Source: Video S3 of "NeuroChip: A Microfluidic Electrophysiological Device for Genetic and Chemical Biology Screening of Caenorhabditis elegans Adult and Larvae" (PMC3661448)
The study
The authors build a transparent PDMS microfluidic chip that holds a living C. elegans in a narrow trapping channel and records the electropharyngeogram (EPG), the extracellular electrical signal of the pumping pharynx (the feeding organ), through built-in electrodes. In an EPG, positive spikes accompany excitation and contraction of pharyngeal muscle, and large negative spikes accompany its relaxation.

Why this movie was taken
The trapping channel, first sized for adults, was made smaller for L2 larvae (about 360–380 µm long). The movie is a computer screen capture. The top right window is the grey camera view of the larva in the chip, with no fluorescent marker. The two Scope windows show the unfiltered voltage trace (MPot, mV) of the same file on different time scales: bar 1 s in the upper window, partly covered, and 500 ms in the lower. Genotype, any drug in the chip, frame interval and image scale are not given for this movie.

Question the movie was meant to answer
What do the larva and its electrical signal do while it is held in the smaller trap?

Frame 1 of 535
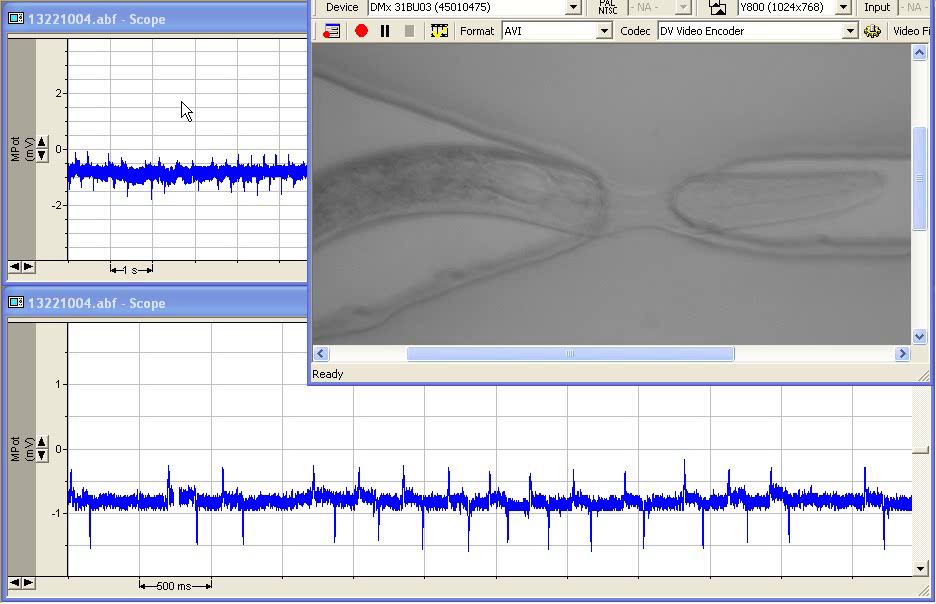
The system is the feeding organ of an L2 *C. elegans* larva, a tube of electrically coupled muscle that pumps food back to the intestine. From other work, MC motor neurons trigger each pump through acetylcholine, calcium channels hold the muscle depolarised and contracted, and M3 glutamate input and the potassium channel EXP-2 help end it (PMC12002347). Current leaking along the body gives the EPG, provided the worm seals the trap well enough to separate the electrodes. The experiment asks whether the narrower channel can do this for such a small animal, and how the larva and its pharynx behave while held.

The larva threads the constriction: its trunk, with the granular intestine, arches in the wider channel behind, and its clear, tapered end lies free in the channel beyond. The blunt outline at the trap is probably the body pressed against the entrance, and the tapered end, free of gut granules, is probably the head. The pharynx would then span the seal, although its movement cannot be judged from one still.

The pharynx is already pumping: about 15 excitation spikes fill the roughly 6 s lower sweep, near 2.5 per second, with irregular intervals. Almost all are followed about 135 ms later by a larger relaxation spike, so the muscle is completing whole contraction cycles. The latest spike, at the break where the sweep is being overwritten, has no relaxation yet. With drug and genotype unknown, the cause of this rate stays open.

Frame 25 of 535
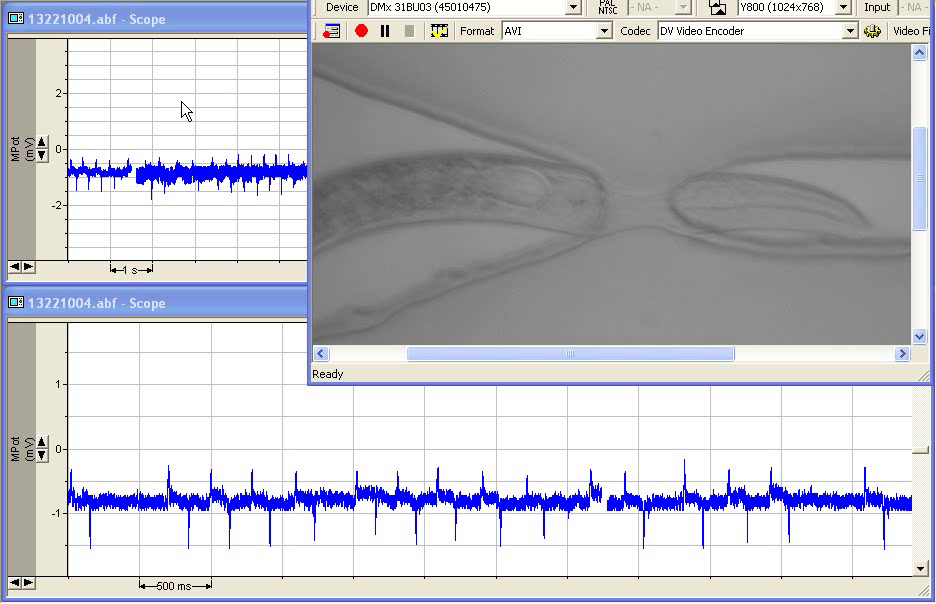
The larva keeps feeding while it probes, with head and pharynx working independently. The tapered head beyond the constriction swings from slightly past mid-channel to one wall, reaches its deepest bend about midway, then partly straightens. The swing probably comes from head body-wall muscle, which has its own motor neurons.

The pharynx can now be seen contracting. At moments between an excitation spike and its relaxation, a dark speck just behind the trap, probably the grinder of the terminal bulb, jerks back toward the intestine, while a line along the middle of the head darkens, as expected if the pharyngeal lumen opens there. In other work, pumping muscle opens the lumen and contracts corpus and terminal bulb together (PMC6499512). The pharynx therefore spans the seal. The clear oval behind the bulb does not beat like this and is probably the front of the intestinal lumen.

The pending pump relaxed after about 135 ms. Over the next roughly 3 s the pharynx fired nine more excitation spikes (near 3 per second), mostly 0.3 s apart with two gaps above 0.4 s. Eight already have relaxation spikes, after about 120–135 ms; the newest is still waiting. Excitation timing therefore varies while every finished pump relaxes promptly, and similar spike heights suggest the seal holds despite the movement.

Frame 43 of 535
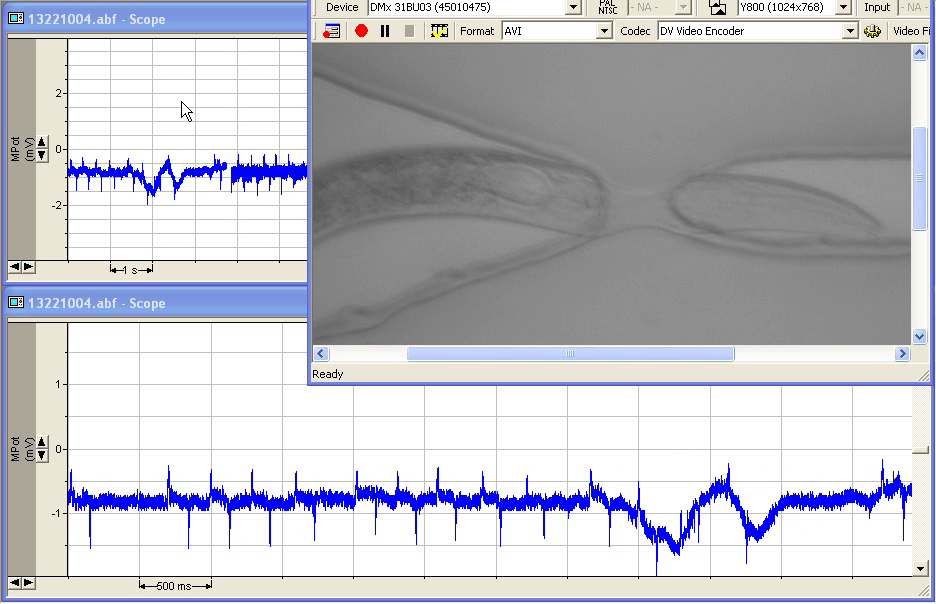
The pharynx pumps through an electrical disturbance, then pauses. While the head is still bent near the wall, the EPG baseline sinks by about 0.7 mV, rebounds above its starting level and sinks again, all within about 1 s. Three excitation spikes ride on these swings, each relaxed after about 120–135 ms, so the muscle kept pumping. Only around the end of the swings does the head begin to lift, extending almost straight and then bending back toward the wall. The drift is too slow for pump transients. The pharynx hardly shifts in the trap meanwhile, so visible slippage or head straightening does not explain it; hidden strain at the seal, movement farther back in the body, or body-wall muscle currents remain possible.

The pending pump relaxed after about 135 ms. After the last pump on the swings, excitation stopped for about 1.1 s, the longest gap so far, while the baseline was steady. The grinder and pharyngeal lumen show no beat during this silence, so the pharynx itself paused and the recording was not lost. One pump has since resumed and relaxed within about 150 ms. In other work, worms held physically still stop pumping (PMC5760098), so restraint may contribute here, but this is a guess.

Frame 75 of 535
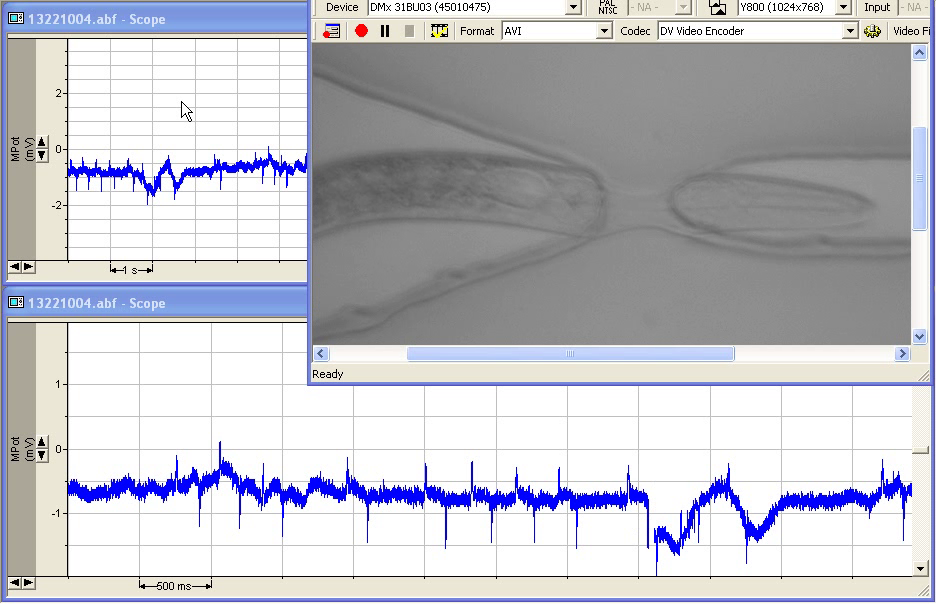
The pharynx returns to regular feeding after a second pause. The pump I described as a resumption was isolated: excitation stopped for almost 1 s more while the head bent deeper against the wall. The earlier pause came with the head nearly straight, so these silences probably reflect lapses in pacing rather than one head posture.

Over the next 3.2 s the muscle fires nine excitation spikes, averaging about 2.5 per second. Runs at 0.3 s spacing are broken by intervals of 0.5–0.6 s. All nine relax, the last right at the sweep break, after about 120–160 ms; the longest of these contractions is the first after the 1 s rest. A rested pharynx may thus hold its contraction slightly longer, although the end of a pump still varies far less than its start.

A slow 0.3 mV baseline hump builds while the head is pressed against the wall and fades as the head lifts; smaller ripples follow during the lift. Hidden strain at the seal or body-wall muscle current could produce both. The baseline then flattens although the head dips again and straightens, and spike heights change little, so the trap still isolates the pharyngeal signal.

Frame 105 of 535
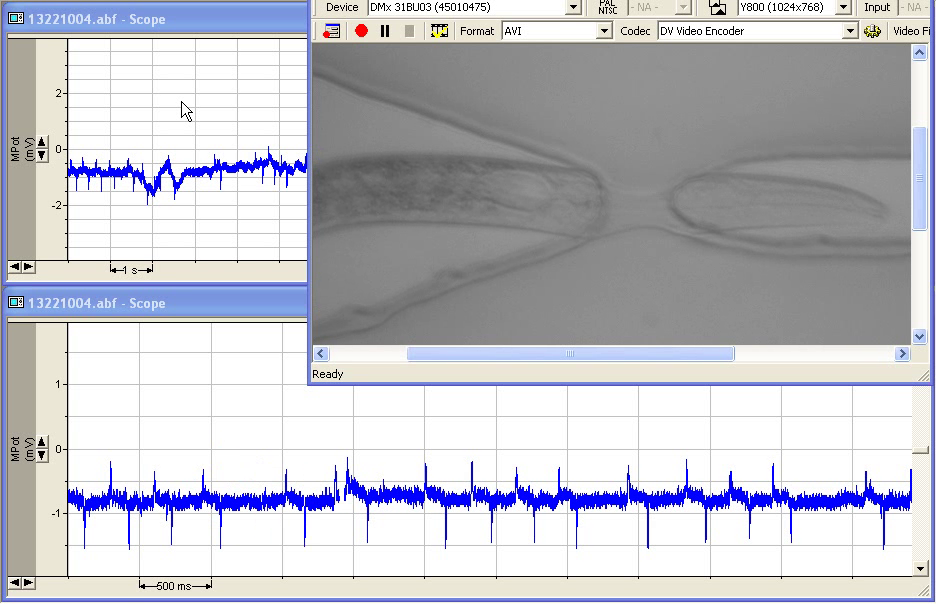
The pharynx settles back into steady feeding, firing ten new excitation spikes in about 3.7 s (near 2.7 per second) with no repeat of the second-long silences. Most intervals are 0.3–0.4 s, but two stretch to about 0.6 s. These are roughly double the usual spacing, so the pacing input, probably from the MC neurons, may occasionally miss a beat that would otherwise excite the muscle; a simple slowing of the rhythm would look similar.

Nine of the ten new pumps have relaxed, within about 120–135 ms, and the newest is still waiting. The muscle therefore repolarises reliably even when excitation comes late.

The larva keeps probing, bending its head toward the wall, straightening and bending again, yet the baseline stays flat and the relaxation spikes keep similar heights. Head bending alone thus does not cause the earlier baseline swings, which leaves hidden strain at the seal, movement farther back or body-wall muscle currents.

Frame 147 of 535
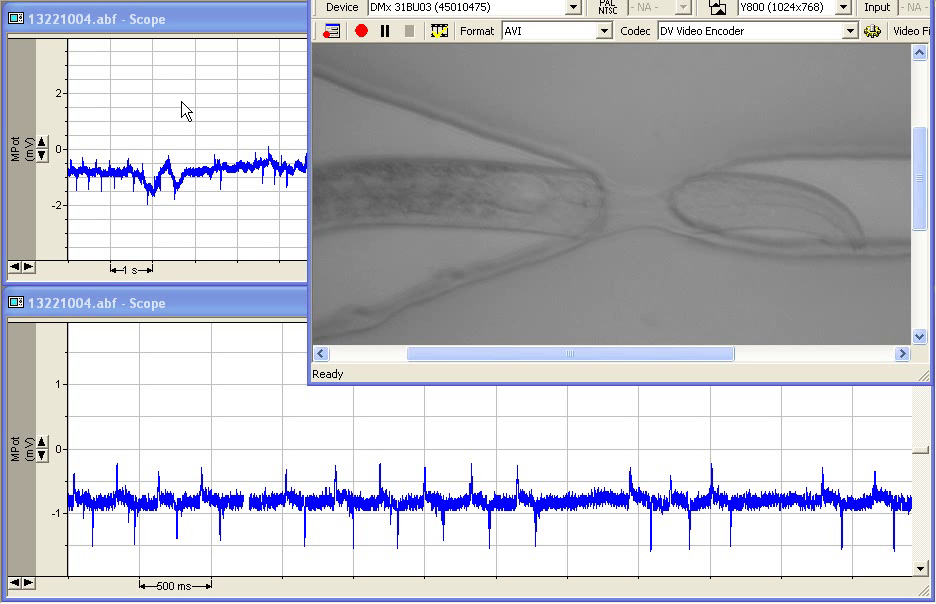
The pharynx keeps pumping at its usual average, but its pacing alternates between regular runs and short lapses. It fires 13 new excitation spikes in about 5.2 s (near 2.5 per second), mostly about 0.3 s apart, with two silences of nearly 0.8 s. These gaps are about 2.6 times the usual spacing, neither double nor triple, which weakens my idea of single missed beats in a fixed rhythm. Probably the excitatory drive itself fades briefly and restarts, although an irregular pacemaker could do the same.

The pending pump and all 13 new ones relax, after about 120–150 ms, including those that follow the gaps. Rest therefore does not visibly disturb repolarisation.

Both silences fall while the head is lifted and nearly straight or just starting to bend. The head then curls deeply until its tip reaches the wall, while the last several pumps stay evenly spaced on a flat baseline. Strong head bending thus neither stops feeding nor breaks the seal, and since an earlier pause came with a bent head, the link between gaps and posture may be chance.

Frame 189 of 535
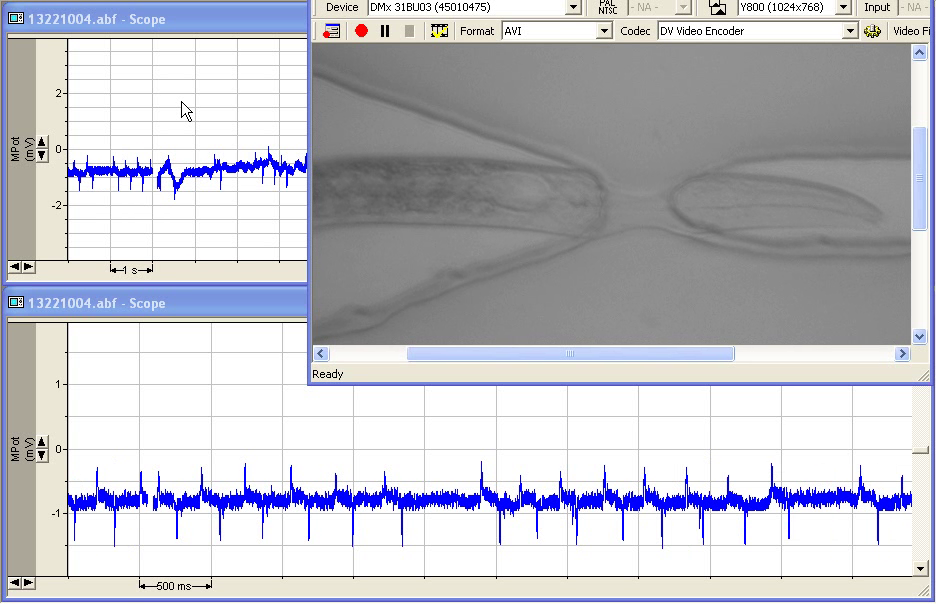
The pharynx now feeds at its fastest sustained rate so far, firing 16 new excitation spikes in about 5.2 s (near 3.1 per second). The beat within runs has not quickened, since spacing stays about 0.3 s; the rate rises because the silences are fewer and shorter. One run of eight pumps is almost evenly spaced.

The two remaining gaps last about 0.6–0.7 s, or 2.1–2.3 times the usual spacing. This partly revives the missed-beat idea that the longer gaps had weakened, though a brief fading of excitatory drive still fits both. Every new pump but the latest has relaxed, after about 110–135 ms, so lapses still come from starting a pump rather than ending it.

The head leaves the wall, straightens, bends once more and straightens again on a flat baseline. Both gaps fall around the straightened phases, as several earlier ones did, while pumping continues through the bend. A weak link to posture thus remains possible, but the head is straight for much of this interval anyway.

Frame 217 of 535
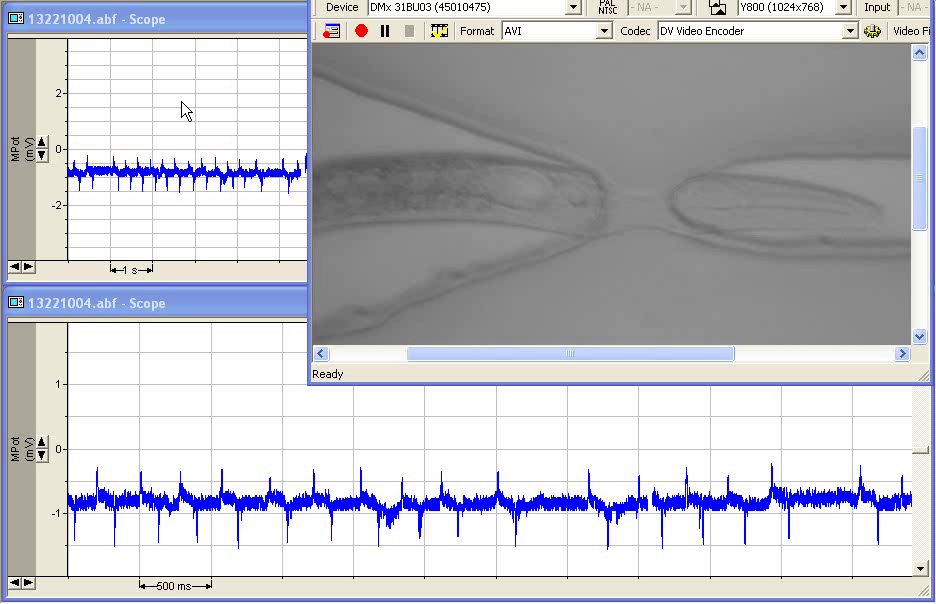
The pharynx keeps up brisk feeding, firing ten new excitation spikes in about 3.5 s (near 2.9 per second). Spacing stays mostly 0.3–0.4 s, broken by one silence of about 0.65 s. That gap is again roughly double the usual interval, so a missed beat remains plausible. It falls while the head is nearly straight, which adds a little to the weak posture link. The pending pump and every new one except the latest relax after about 110–140 ms, so repolarisation remains steady.

Meanwhile the head swings down to the wall, lifts, straightens and begins to dip again. The baseline, flat through the deep bend, sags twice by about 0.2 mV for roughly 0.2 s, first around the lift and later around the new dip. Both sags begin near relaxation spikes, but most relaxations lack one, so strain at the seal or body-wall muscle currents are likelier than a change in pharyngeal repolarisation. These dips are far smaller than the early swings, and pump spikes remain clear.

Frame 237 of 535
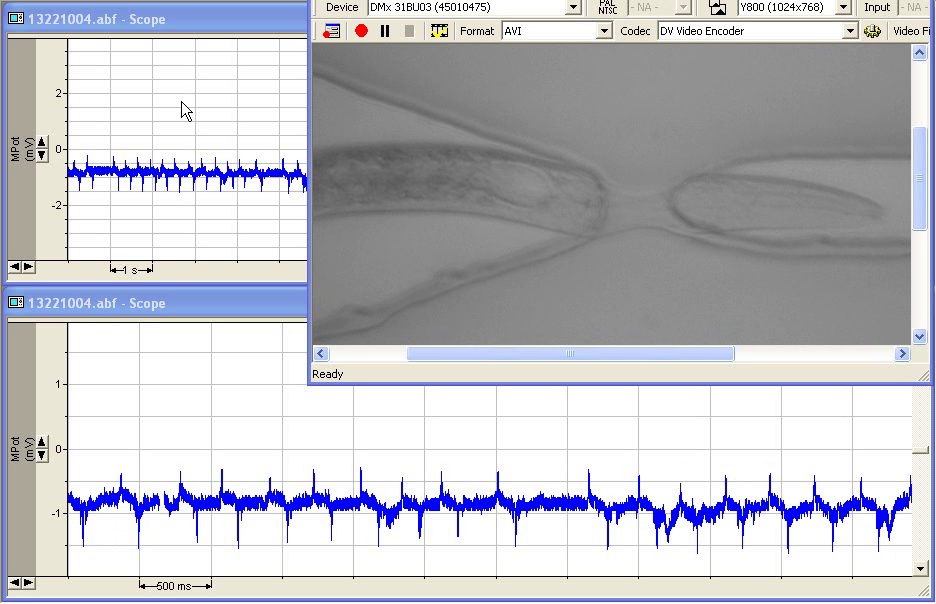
The pharynx feeds through a full head swing without missing a beat. Seven new excitation spikes arrive in about 2.5 s (near 2.8 per second), and for once there is no silence. Their spacing instead lengthens smoothly, from about 0.30 to 0.38 s, so the excitatory drive, probably from the MC neurons, may be slowing slightly rather than dropping out. The pending pump and all seven new ones relax after about 110–130 ms. Pumping stays regular even as the head straightens, which weakens the suggested link between pauses and a straight head.

The baseline sinks by about 0.4 mV as the head starts its dip, stays slightly low through the deep bend, and sinks again about 1.5 s later as the head lifts. This repeats and enlarges the earlier pairing of sags with bending and lifting, which favours strain at the seal or body-wall muscle currents. Since other bends left the baseline flat, head posture alone is probably not enough. Pump spikes remain clear, so the trap still resolves each pump cycle.

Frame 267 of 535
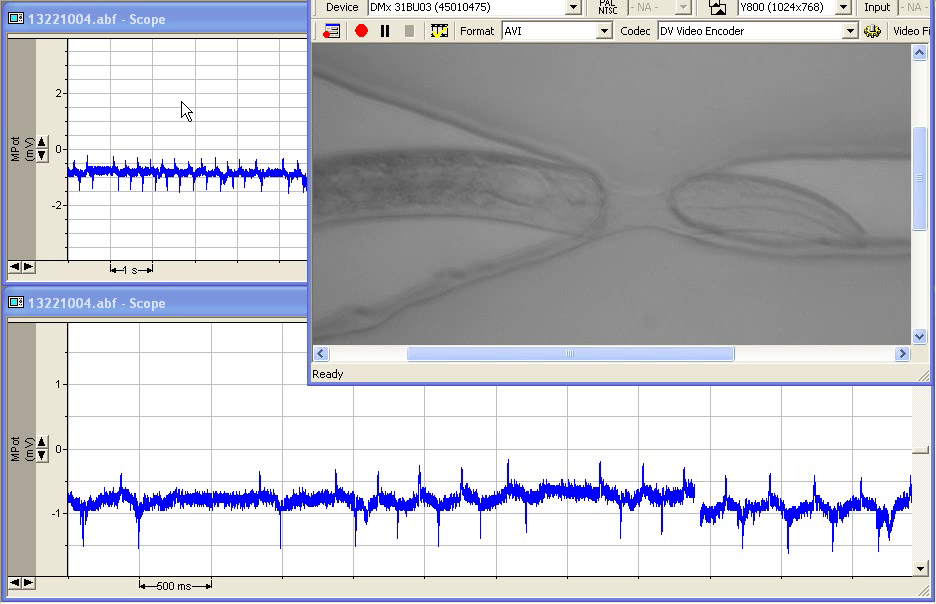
The gradual slowing I noted last time ends in a silence of almost 1 s, and the pharynx then restarts in steps: one pump, about 0.5 s of waiting, then a run spaced about 0.3 s. Waning and recovery of excitatory drive, probably from the MC neurons, fits this better than isolated missed beats, although the later 0.65 s gap is again about double the usual spacing. The nine new excitation spikes in about 3.7 s average 2.4 per second. All but the newest have relaxed. The three pumps that follow waits over 0.5 s take about 140–150 ms and the others average about 130 ms, so a rested muscle seems to hold its contraction a little longer but still repolarises reliably.

The long silence falls while the head is nearly straight, but the later gap comes while the head is bent against the wall, so posture does not reliably predict lapses.

The baseline recovers from its sag and rises by about 0.15 mV as the head holds this bend, the opposite of the previous bend. Bending therefore has no fixed electrical effect; probably how the body sits in the seal matters more.

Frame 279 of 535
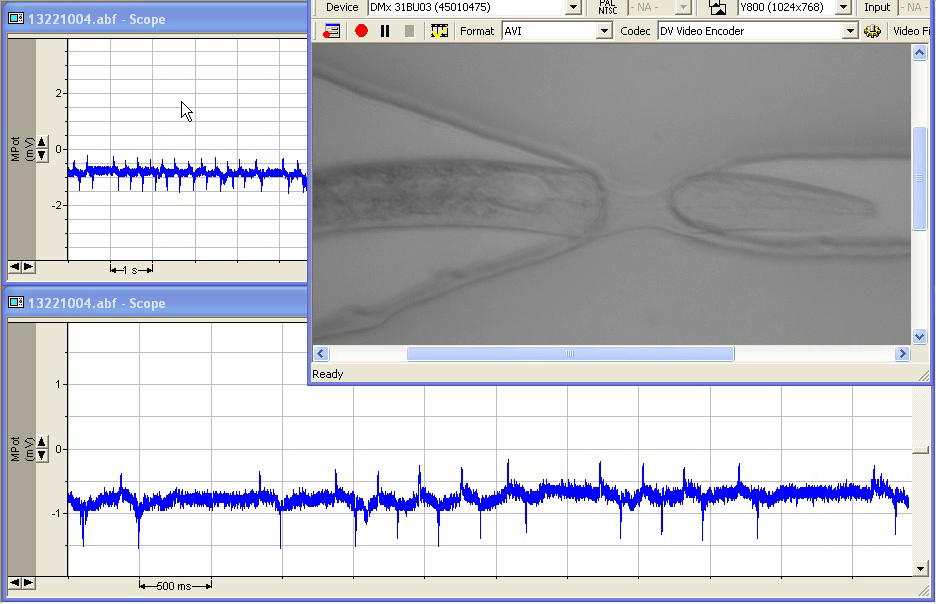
The pharynx lapses again: after one ordinary pump it stays silent for about 0.95 s, then resumes. With only two new excitation spikes in about 1.5 s, feeding falls to roughly 1.3 per second, the slowest short stretch among recent intervals. The gap is about 2.5 to 3 times the usual spacing. A temporary loss of excitatory drive, probably from the MC neurons, therefore still seems likelier than a single missed beat, although several missed beats in a row would look the same.

The pending pump and both new ones relax after about 125–150 ms, the longest after the rest. The excitation spike after the rest is only slightly smaller than before, so the muscle itself seems ready to fire and repolarise once triggered.

The head lifts off the wall at the start and stays nearly straight or tilted slightly to the other side through the silence, as in several earlier lapses, but regular pumping has also occurred in that posture. The baseline shifts by no more than about 0.1 mV during this lift, so lifting alone does not produce the earlier sags. The trace is flat and neither the grinder nor the pharyngeal lumen beats during the silence, so this is a real pause, not a lost seal.

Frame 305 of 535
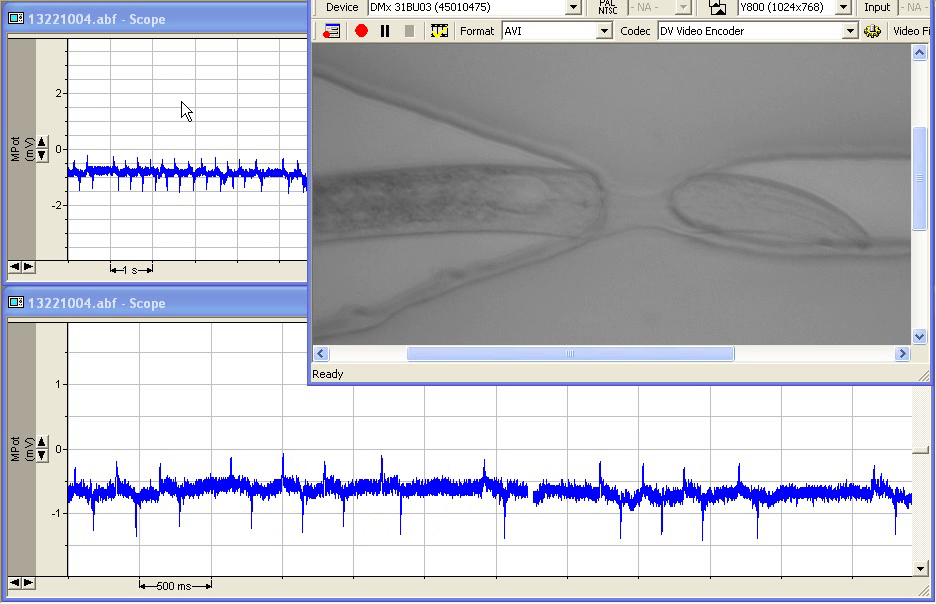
The pharynx resumes feeding after its lapse with a run spaced about 0.3 s, then loses regularity again. Eight new excitation spikes in about 3.2 s average 2.5 per second, with intervals stretching to 0.5 s and finally 0.7 s. These lie between one and three usual spacings and do not all fit whole missed beats, which favours a fluctuating excitatory drive, probably from the MC neurons, although an irregular pacemaker remains possible. All eight pumps relax, after about 135 ms on average but 140–147 ms after the two longest waits, so contraction again seems slightly longer after a rest.

The head bends to the wall as the fast run begins, partly lifts, then dips again. The longest gap overlaps the partial lift, but regular pumping has also occurred with the head lifted. After a brief dip, the baseline rises by about 0.15 mV during the first bend, much as in the bend before the last lapse, so a small change at the seal or body-wall muscle current is probable. Pump spikes remain clear throughout.

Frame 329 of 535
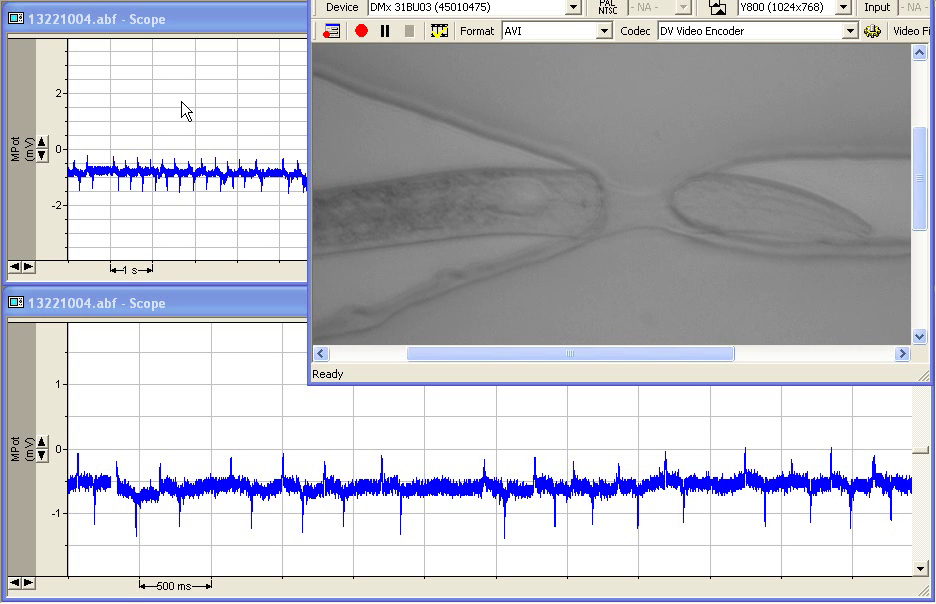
The pharynx recovers from its last lapse and feeds briskly again, with nine excitation spikes and nine relaxation spikes in about 3 s, so every pump is completed. Most begin 0.3–0.35 s apart, with a single wait of about 0.55 s, so excitatory drive, probably from the MC neurons, has strengthened or steadied. Relaxation follows after about 110–140 ms, the pump after the wait again among the longest.

The larva holds its head bent against the wall through most of this run and lifts the tip slightly at the end. Sustained bending therefore does not hinder feeding.

The baseline rises by about 0.1 mV early in the bend and stays up. Around then the clear space behind the terminal bulb becomes slightly more distinct, and the trunk behind the trap gradually pivots. The body may have rolled or reseated in the trap, which modestly supports a seal change over muscle current.

